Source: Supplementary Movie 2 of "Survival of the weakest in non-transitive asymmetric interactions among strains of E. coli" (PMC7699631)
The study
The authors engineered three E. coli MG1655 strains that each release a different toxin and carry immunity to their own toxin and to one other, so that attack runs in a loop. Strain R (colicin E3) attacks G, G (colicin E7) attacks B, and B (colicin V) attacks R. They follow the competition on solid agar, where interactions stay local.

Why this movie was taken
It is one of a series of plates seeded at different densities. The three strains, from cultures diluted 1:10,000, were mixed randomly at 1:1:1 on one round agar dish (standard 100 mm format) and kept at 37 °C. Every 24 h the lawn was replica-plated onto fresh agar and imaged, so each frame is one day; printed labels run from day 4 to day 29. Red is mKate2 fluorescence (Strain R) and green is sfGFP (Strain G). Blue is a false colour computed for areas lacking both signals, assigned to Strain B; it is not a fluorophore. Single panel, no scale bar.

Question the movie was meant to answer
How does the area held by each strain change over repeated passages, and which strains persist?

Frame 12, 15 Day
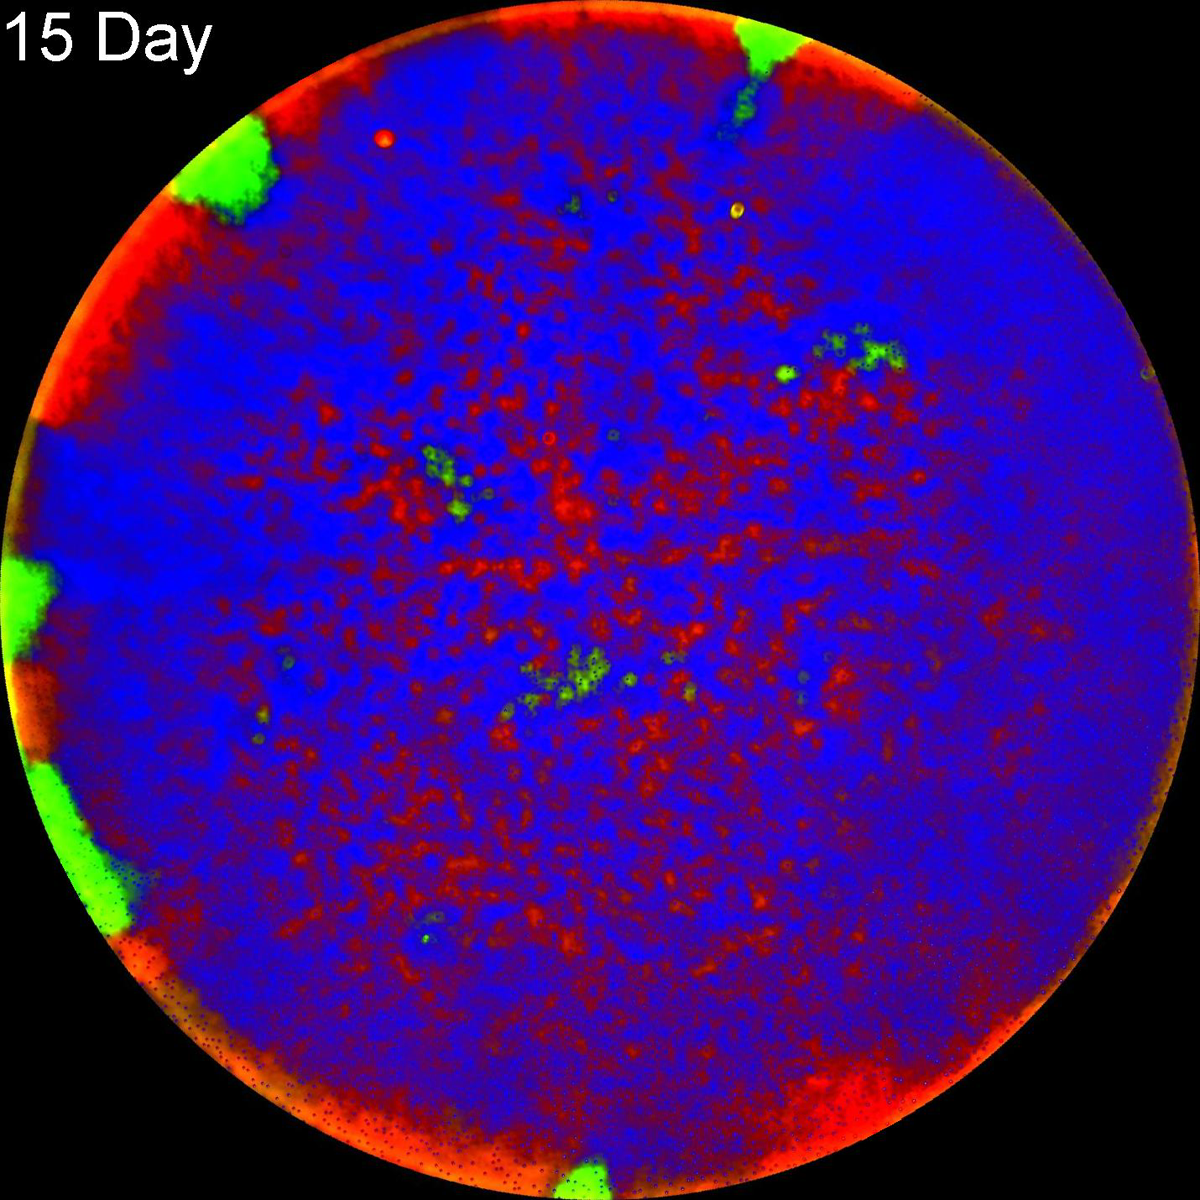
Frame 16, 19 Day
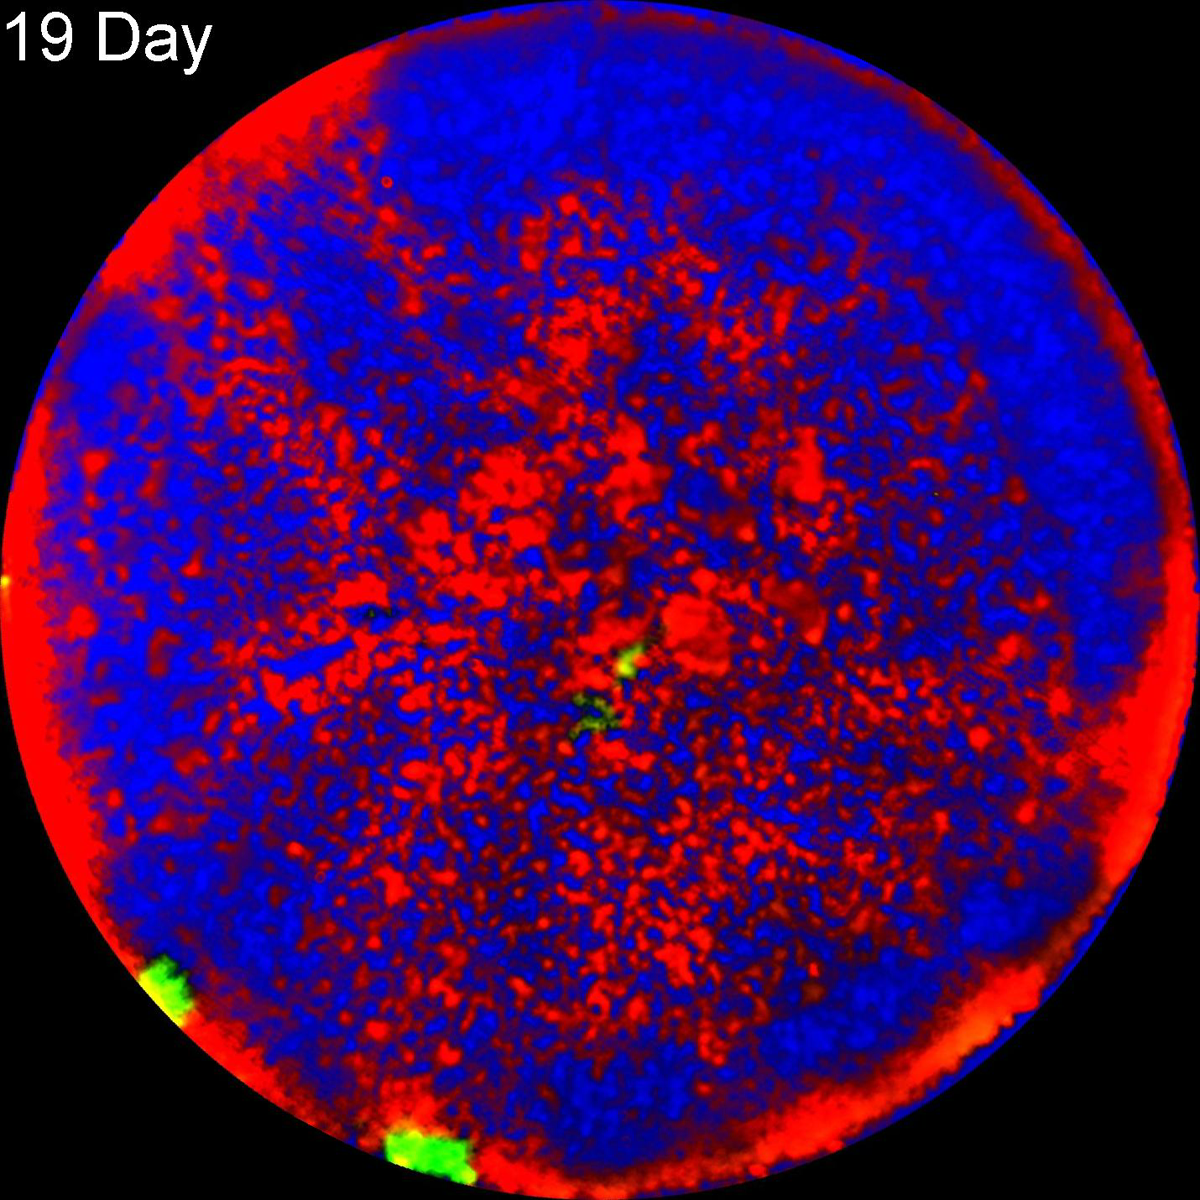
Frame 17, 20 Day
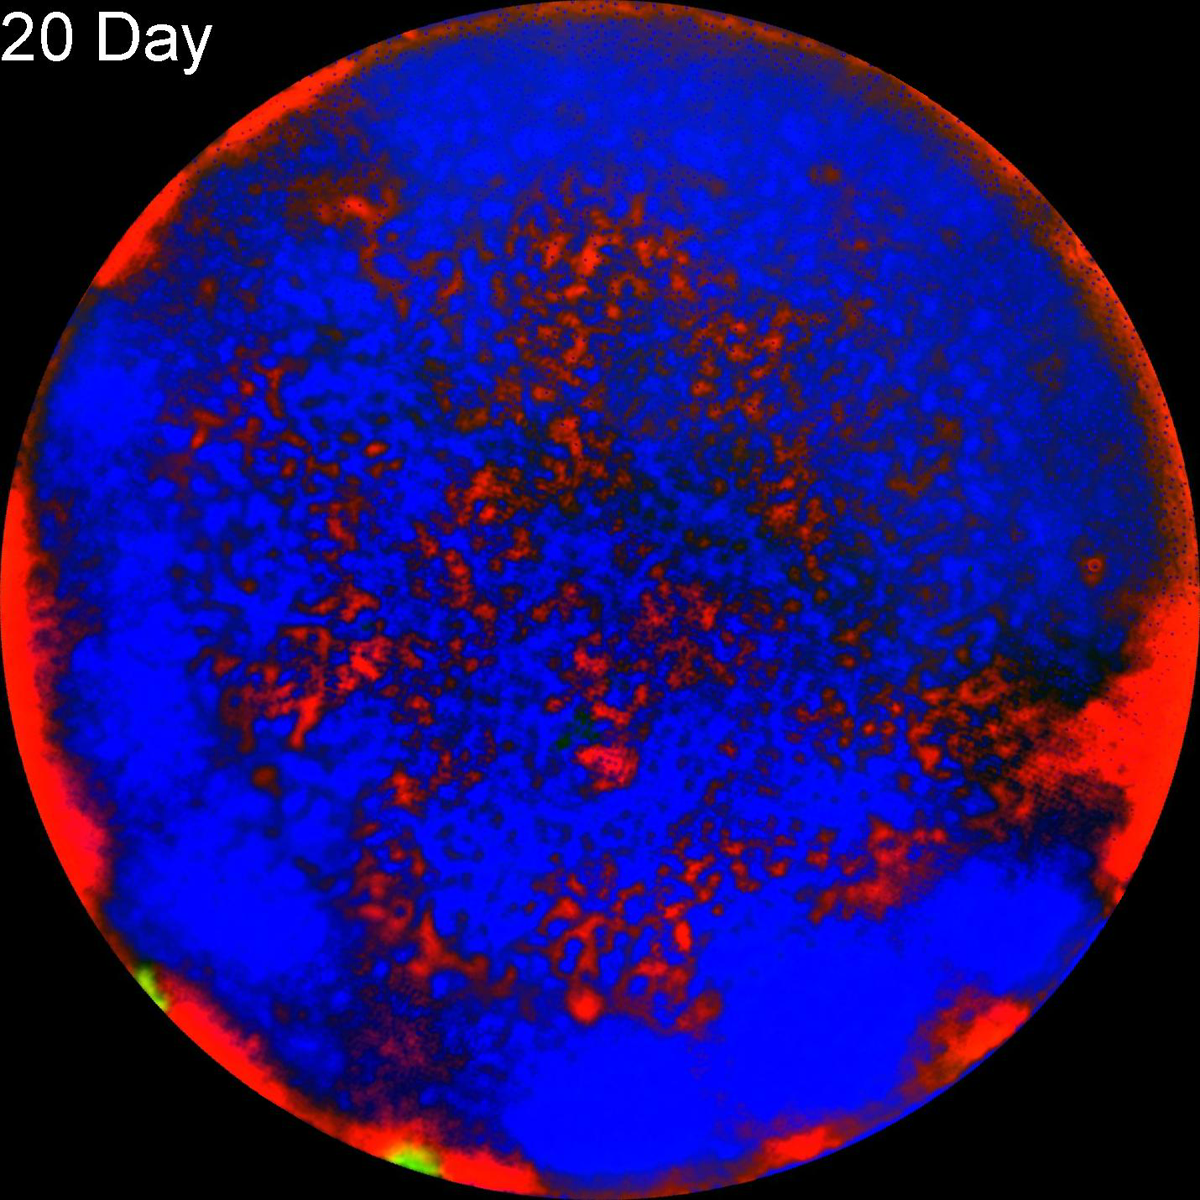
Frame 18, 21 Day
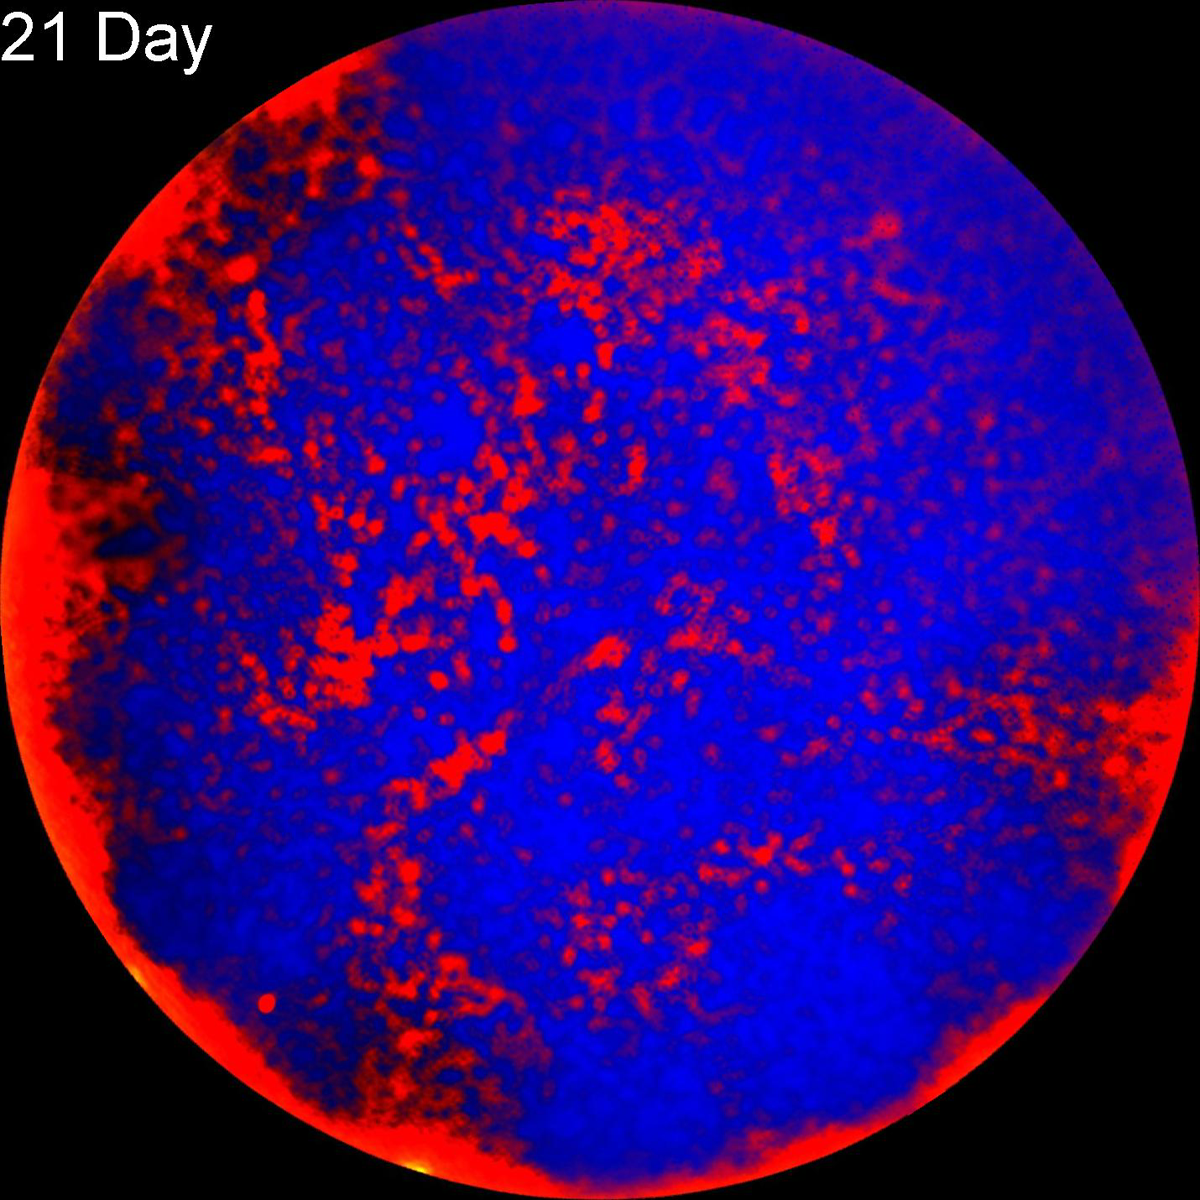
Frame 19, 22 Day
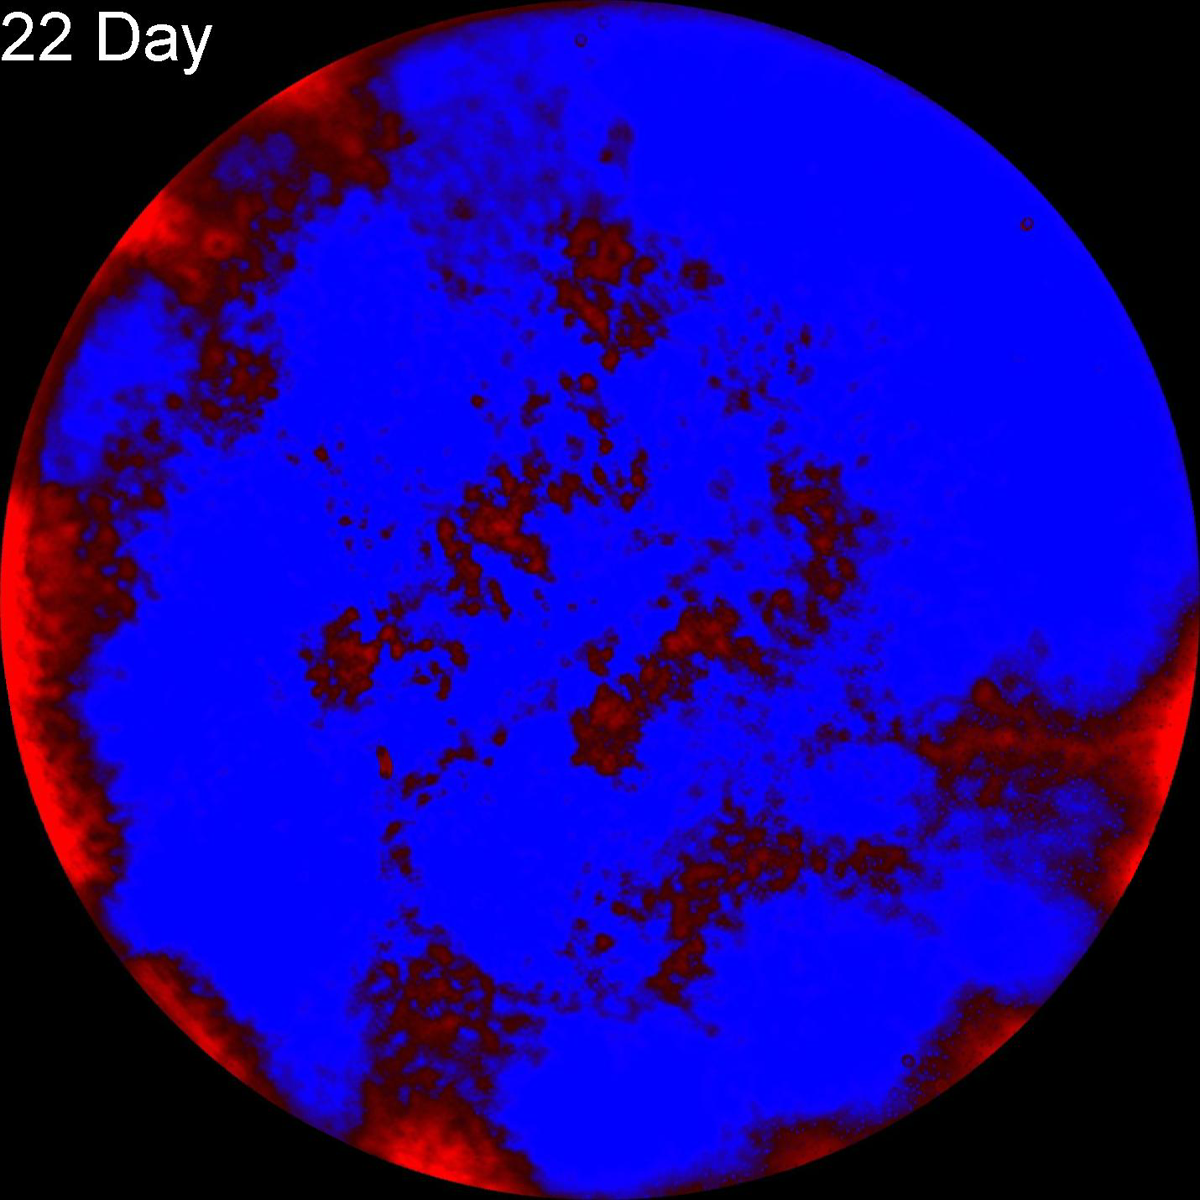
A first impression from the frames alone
The last large R patch appears to descend from the site of one of the last G refuges. Seen: following the two plate turns, the G rim domain that was among the last visible (a speck at days 20-21) maps to the bottom R block of days 22-24 and then to the upper-right R patch still dense at day 29. The lower-right G pocket, taken by R by about day 15, maps to R's right block and then to the upper-left block that nearly disappears by day 28. Inference: an R patch may last in proportion to how recently it replaced G, because B has had less time to enter it. This is an ordinary alternative to the colicin V-resistance idea for the upper-right patch. The cases are few, and the small lower-right cap, from a weaker G site, still survives at day 29.

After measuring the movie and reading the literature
Last red patch lies near a late green refuge
On one three-strain dish, the red patch that outlasts all others lies on and beside a rim site where green survived almost longest, but this holds for only one of the two latest green sites, so how recently red replaced green does not predict how long red lasts there.

On this dish R kills G, G kills B and B kills R. G vanishes first, then B consumes R. Does the last R patch stand where G last held out, and is that why it lasts?

What cannot be shown comes first. There is one dish and no usable replicate: Movie 1 cannot be registered over days 13-19 and Movie 5 ends with G present. Resistance was not tested. The rule that R lasts longer where it replaced G more recently failed its direct test.

The descent itself is seen. The plate turns by -46 deg between days 17 and 18 and by -159 deg between days 25 and 26, confirmed by separate channels or by bypass frame pairs. In a common frame, lower-left G covers 154-173 deg on day 15 and 160-164 deg on day 20. R then peaks at 160-166 deg on days 19-23 and about 170 deg to day 29. The final patch overlaps the earlier G footprint but is centred 8-10 deg off the last G. The lower-right pocket also maps as the first reader said.

But this is 1 of the 2 latest G sites. The left domain was green just as late, on days 20 and 21, and R there stays at or below 0.14 of the frame maximum. Over seven rim sites, last G and last R are unrelated: rho -0.28 to -0.17 at three thresholds and +0.37, not significant, at the most lenient. Rim-wide, last G predicts R on days 22 and 24 but not significantly on days 26-29. Some measurements do lean the first reader's way: interior R on day 27 and some late model frames. They are too few or too mixed to carry the rule.

My preferred account is ordinary attrition: G sites lie in R-rich rim ground, and larger R blocks take longer to erode. R area on day 22 goes with last-R day (rho 0.77, p 0.04, seven sites), and in the resistance-free model patch size predicts survival. The support is modest: areas on days 19-21 are not significant, connected size does not predict, and the winner was only fourth in area on day 22. I give this 45%. The patch does not shrink by area from day 24 to 29, so resistance stays open, as does shelter by G or chance.

The paper describes R invading G in another dish and shows this one in stills and in Fig. 2c, without following any site. What remains is a correct piece of tracking of one patch, with an unsupported rule attached.

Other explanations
1) R lasts because it replaced G recently: about 15%. For: the one match; rim-wide last-G vs R on day 24, rho 0.63, p 0.008. Against: 1 of 2 equally late sites fails; lower-right and top sites lost G early yet held R to days 26-28; rim-wide relation on day 27 0.38 (p 0.08) and on day 29 0.28 (p 0.09).
2) G shelters R beside it, since G kills B: about 15%. For: patch offset 8-10 deg from the last G; R against G in Movie 1, days 20-29. Against: the left G site had R beside it and left nothing. Untested.
3) Colicin V-resistant R: about 10%. For: dense to day 29, and its relative area does not fall (5031 on day 24, 1565 on day 26, 3813, 3847, then 5116 on day 29). This corrects my first draft, which said by eye that it shrinks. Against: no clear outward expansion, radial depth 83, 47, 63, 55, 64 px; the sensitive-only model also leaves a late edge patch. Untested.
4) Chance overlap with one of about 7 sites: about 15%; not excluded by day-29 p = 0.09. Registration error: rejected.

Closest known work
Nearest opened: PMC7699631 (the source): same dish and same R-takes-G, B-takes-R order, plus shielding of colony interiors. Left as new: only the tracked position of one patch on one dish.
PMC4161892 (opened by keyword): three-strain colicin community in connected patches; coexistence by spatial separation; no three-toxin loop, no site descent.
PMC7870943 (search abstract only): side-by-side printing of E. coli makes a refuge for susceptible cells; two-party.
PMC4032534 (search abstract only): producer, sensitive and resistant E. coli in range expansions; different design.
Five searches showed no paper on patch lifetime against time since takeover; this is a limited search.

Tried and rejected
'Best-connected block' explanation: rejected by component areas.
'The patch shrinks' (by eye): not borne out by area, days 24-29.
First montage turned the wrong way, discarded (redone).
Bottom site, automatic last G on day 19: ambiguous because of a glare strip, so day 17 is used.
Rim-wide relation: p 0.011 on days 22 and 24, but p 0.24 (day 26), 0.08 (27), 0.65 (28), 0.09 (29).
R on day 19 predicts R on day 24 (0.79) and day 27 (0.59, p 0.017) but not day 29 (0.20, p 0.28).
Interior: R higher on late-G ground on day 27 (difference 49, p 0.017) and day 29 (6.6, p 0.033); on day 24 p 0.067. This favours the first reader's idea, but rests on a few central clumps, and the detector missed G on days 4-7.
Model Movie 3: R against last G, rho 0.03-0.10; enrichment on the last 1% of G ground 1.1-3.6, mixed p; partly favours a local link, but counts include stray green pixels (probably axis marks) and the shift null does not preserve edges.
Movie 1 days 13-19 not registrable. RPS-1 medium grid: p 0.008 at one time point, 0.28-0.41 at the other three. RPS-2 dish: rho 0.40-0.51, p 0.008, set aside because its attack loop is reversed and G is still present.

